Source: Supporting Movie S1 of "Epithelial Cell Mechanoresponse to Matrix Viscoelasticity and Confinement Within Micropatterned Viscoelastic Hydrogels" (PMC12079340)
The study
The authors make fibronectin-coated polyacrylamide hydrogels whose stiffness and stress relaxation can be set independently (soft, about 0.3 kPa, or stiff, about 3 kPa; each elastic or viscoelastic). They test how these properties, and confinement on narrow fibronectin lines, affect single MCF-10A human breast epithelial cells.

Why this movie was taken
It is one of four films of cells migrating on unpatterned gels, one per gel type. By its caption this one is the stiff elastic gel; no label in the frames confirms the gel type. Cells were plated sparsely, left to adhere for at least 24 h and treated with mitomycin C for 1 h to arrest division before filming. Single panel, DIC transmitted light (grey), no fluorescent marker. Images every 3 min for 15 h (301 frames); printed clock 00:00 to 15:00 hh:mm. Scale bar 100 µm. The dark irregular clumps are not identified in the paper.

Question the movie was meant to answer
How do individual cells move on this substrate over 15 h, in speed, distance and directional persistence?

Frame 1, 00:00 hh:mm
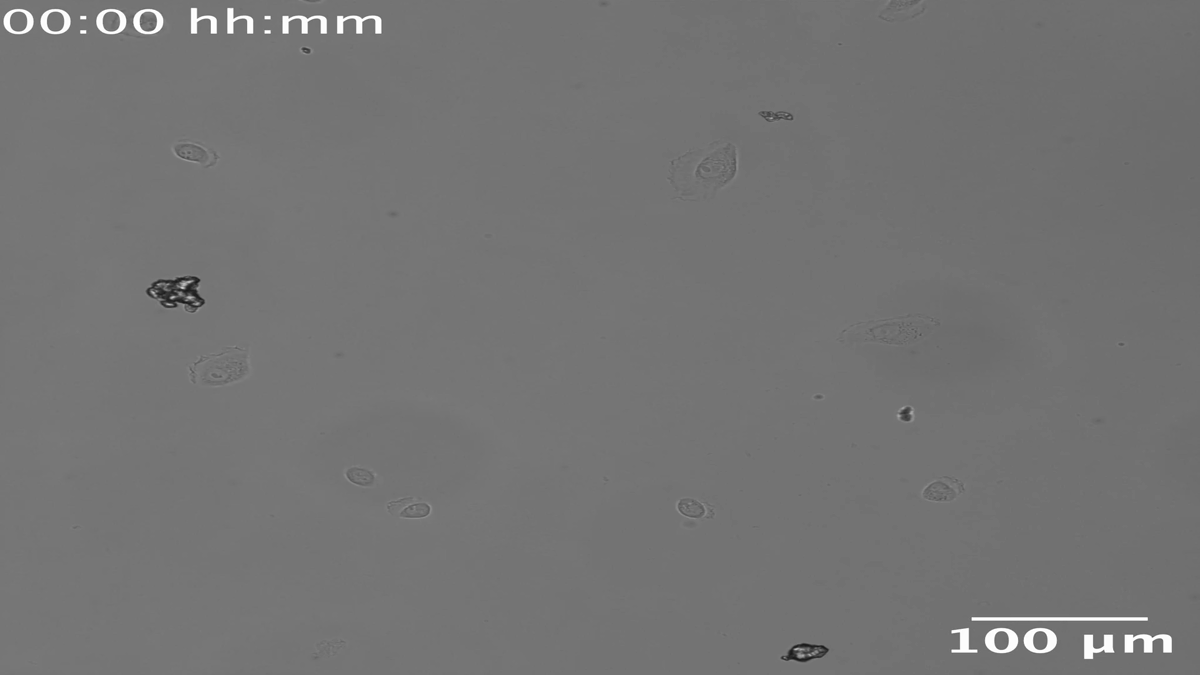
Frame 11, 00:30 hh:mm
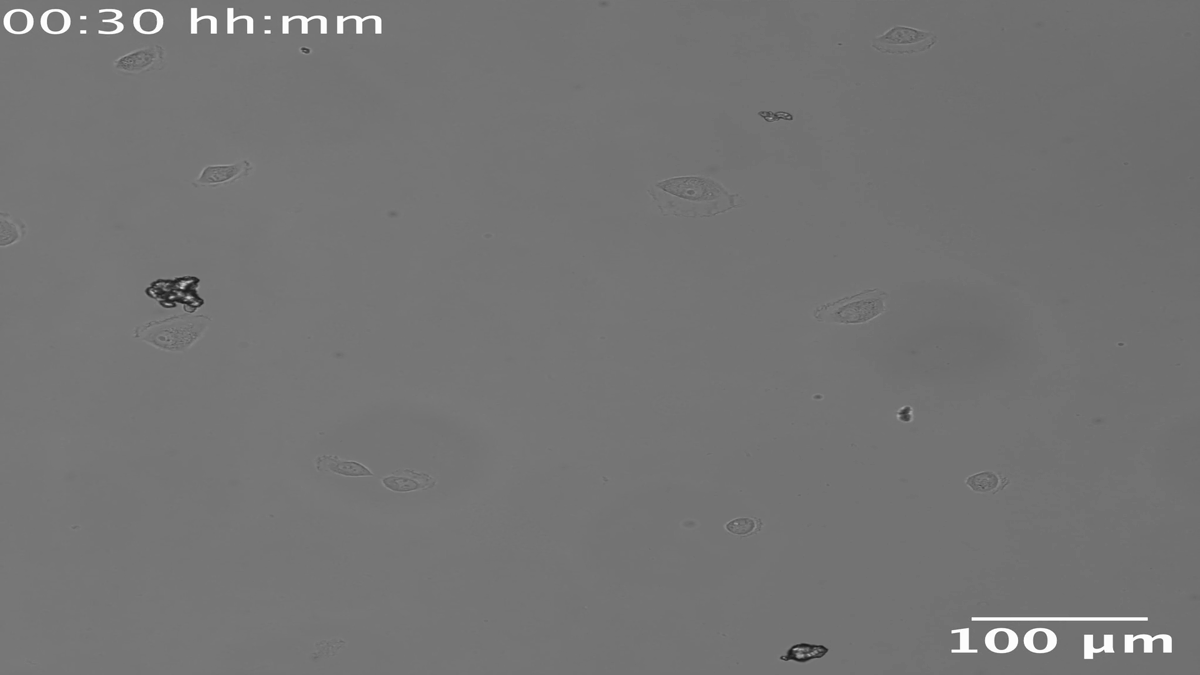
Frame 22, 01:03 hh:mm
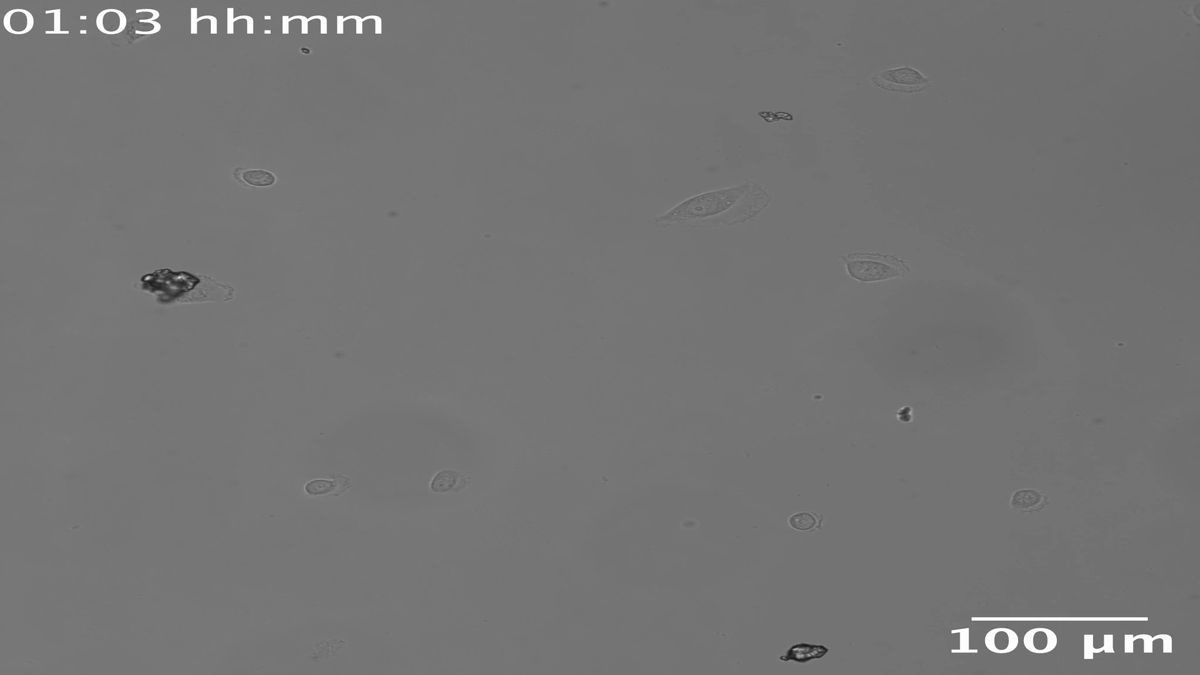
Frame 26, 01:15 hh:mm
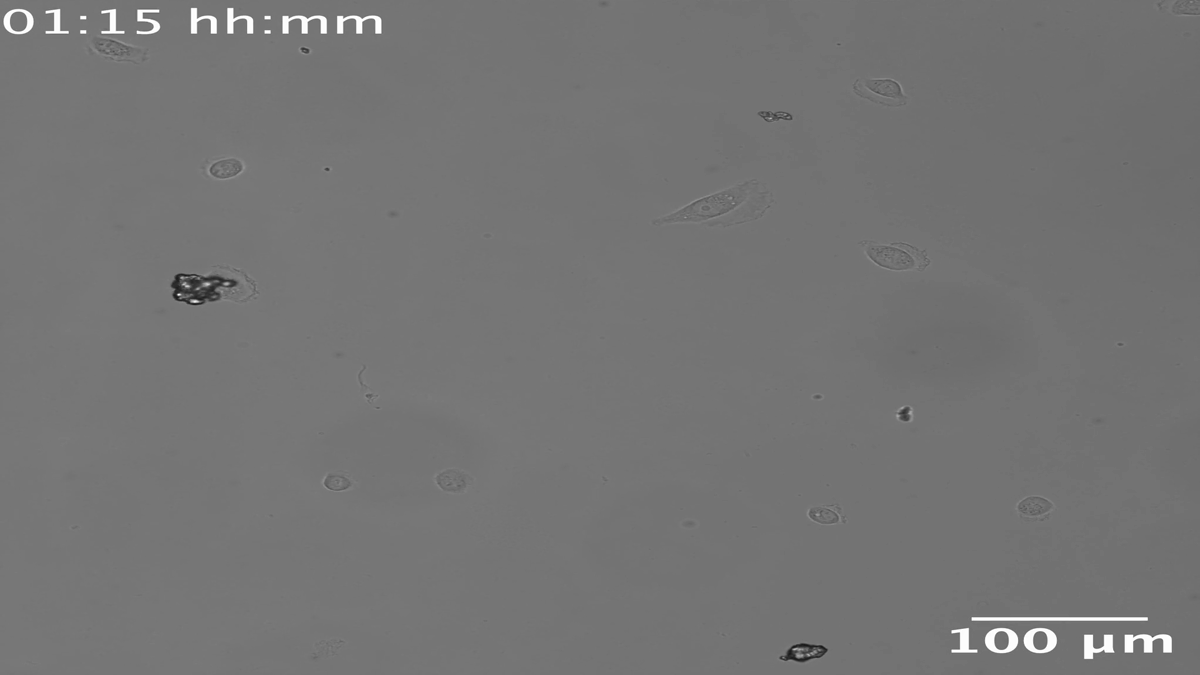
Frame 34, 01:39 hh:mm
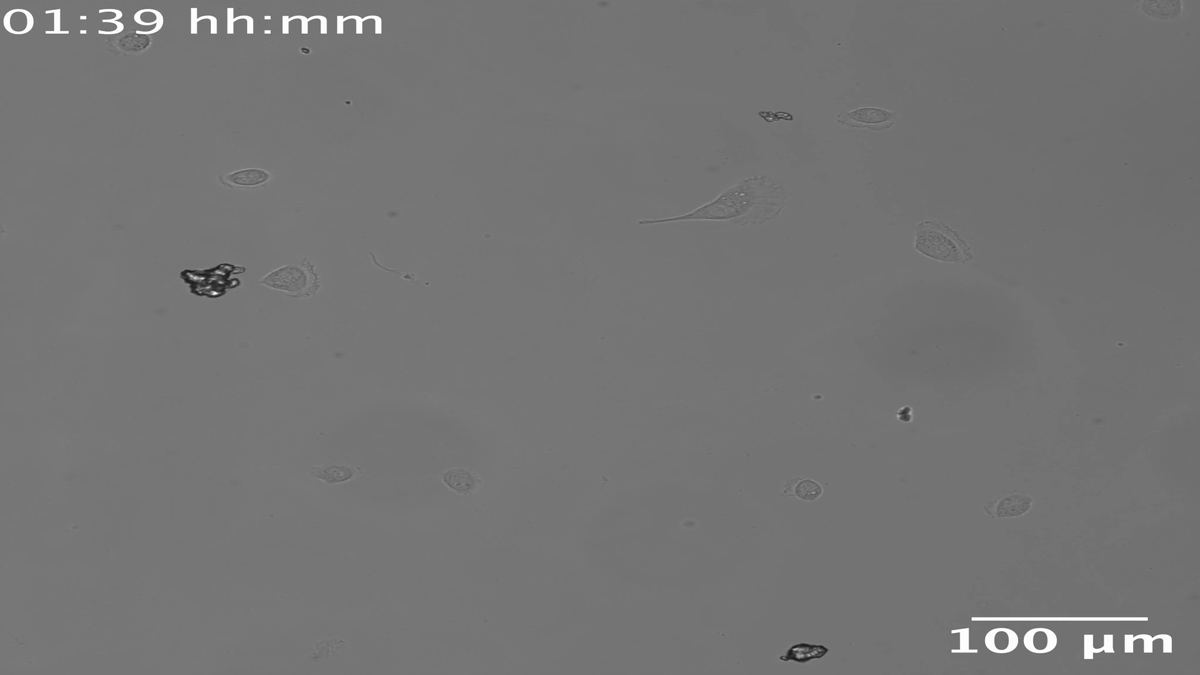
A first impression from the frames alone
Migration is non-stationary: early straight runs give way to about 12 h of local confinement. Seen: the small lower cell runs about 70 µm rightward in the first 75 min, curves back, and from about 03:00 to 15:00 stays within a patch a few tens of µm across. The lower-right cell moves about 70 µm rightward by about 03:00, then also stays near one place to the end. The clump's cell travels widely until about 04:30 and later makes only small circuits. The notes treat short persistence as a fixed property, but in these cells net dispersal falls with time. A 15 h average of speed or persistence would mix the two regimes. Inference: causes could include fading stimulation after the medium change and mitomycin wash, delayed mitomycin stress, light exposure, or self-made adhesive territory. Not all cells comply: the two right-hand neighbours still run late, and the left-edge cell is fast at the end.

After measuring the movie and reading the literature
Cells in one film roam less after five hours
In one film of breast epithelial cells on a stiff elastic gel, 10 of 11 tracked cells travelled less per hour after the first five hours, with the largest drop at about 4 to 6 hours in 8 of the 11, so their movement is not steady over time; why they slow is untested.

What could not be tested comes first. There is one Stiff E unpatterned film, no untreated control and no record of chamber conditions, so no cause can be established.

What is seen is a fall in dispersal with time. The small lower cell runs about 74 µm in 75 min and then stays in a patch whose radius of gyration shrinks from 21 to 1.5 µm per 3 h window; the lower-right cell and the clump's cell behave similarly. Across the field, 1 h net displacement averages 30.5 µm before 5 h and 14.1 µm after, lower in 10 of 11 cells (p=0.002). Last versus first 3 h, it is lower in 8 of 8 cells at either plausible pixel aspect (p=0.008). Median speed falls from 0.83 to 0.43 µm/min (6 of 7 cells). The largest step falls at 3.8-5.9 h in 8 of 11 cells, against about 3 in shuffled tracks (0 of 300).

Several measurements go against a simple story. Three cells step at other times and one moves slightly more after 5 h. The MSD exponent and straightness are not significantly lower in the last window (p=0.156, 0.109). R-mid circles without slowing, and left-edge segments still move at 1.0-1.25 µm/min. The 5 h split and timing test were chosen after seeing the data. Horizontal stretch of about 1.5-1.8 makes absolute distances uncertain.

The shared timing favours, without proving, a dish-wide change (about 50%). Two fixed particles shift in focus from about 5-7 h, but the drift continues for hours. The two newcomers among the eight weaken a pure territory account, yet cells that enter are by selection mobile, and one steps when it meets a neighbour. Delayed mitomycin is the main rival. Cells revisit their own ground somewhat more than surrogates, so footprints, known in MDCK cells, may contribute. Phase alternation, known in MCF-10A, fits the shuffles poorly.

None of the three other films shows the same step: Stiff V cells hardly move, Soft E is mixed, and Soft V tracks still travel 30-33 µm per h late.

The paper shows 5 h trajectories, a speed and one exponent per gel; I found nothing against elapsed time. For this field, persistence and dispersal depend on when they are measured. Whether that holds for the authors' dataset is unknown; windowed analysis of all their positions would settle it.

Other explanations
1. Delayed mitomycin C stress, about 20%. For: one treatment clock; mitomycin slows corneal epithelial cells (PMC6761181). Against: that paper says velocity over time was routinely checked for no change; Soft V cells still run late. No untreated control, so untested.
2. Self-made footprint or local trapping (including contacts and the clump) as main cause, about 13%. For: revisits exceed segment-rotated surrogates across 10 cells (0.74 versus 0.59, p=0.010; 0.67 versus 0.53, p=0.027 at aspect 1.778); R-mid circles without slowing. Against: only 2 of 10 cells individually below 0.05, and R-top revisits less than its surrogate; the surrogate mixes early and late segments; common timing; speed falls in 6 of 7. Conditioned-gel test not possible.
3. Chance alternation of directional and re-orientation phases (PMC2835765), about 12%. Against: 0 of 2000 and 0 of 300 shuffles. For: one field, post hoc tests, interacting cells.
4. Tracking or display artefact, about 5%. Against: the 3 h window result holds at both aspects; no repeated frames (minimum difference 0.21) and bottom-edge debris drifts under 3 px; confined cells are seen in place; the tracker reads 0.02-0.2 µm/min in nearly all windows of nearly static Stiff V cells (one reads 0.4 in its first window). For: hand points in three tracks, uncertain aspect and slow focus drift.

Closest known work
Nearest: PMC8257581 (opened by passages): mitomycin-treated MDCK cells show ageing, with increments depending on measurement time in 1D and 2D, explained by footprints. Same: sparse epithelial cells, fibronectin, mitomycin C, displacement depends on elapsed time. Differs: cell line, longer tracking, and a conditioned-substrate test.
PMC2835765 (opened by passages): MCF-10A alternate directional and re-orientation phases on plastic; no elapsed-time trend in passages read.
PMC6761181 (opened by passages): mitomycin slows corneal epithelial migration; velocity over time checked.
Left as new: only the description in one MCF-10A field on one stiff elastic gel, and the clustering of steps in 8 of 11 cells. Searches 26, 32, 37 and 38 gave no direct match.

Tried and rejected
Gain 2 saturated two bright movies. First detector run gave no output; a missing import failed one run, redone in a check. Threshold 2.2 picked up background, raised to 3.4. Tracks 1 and 9 swapped on contact, reassigned by position and cut at frame 215. Frame differences rise modestly in frames 68-79, mainly where cells and the clump move, and debris appears about frames 72-84; no global jolt shown. Revisit test judged too weak to establish footprints. A steady 3 h onset for the field was rejected: the fall is nearer 5 h, although the small lower cell itself is confined from the 3-6 h window.

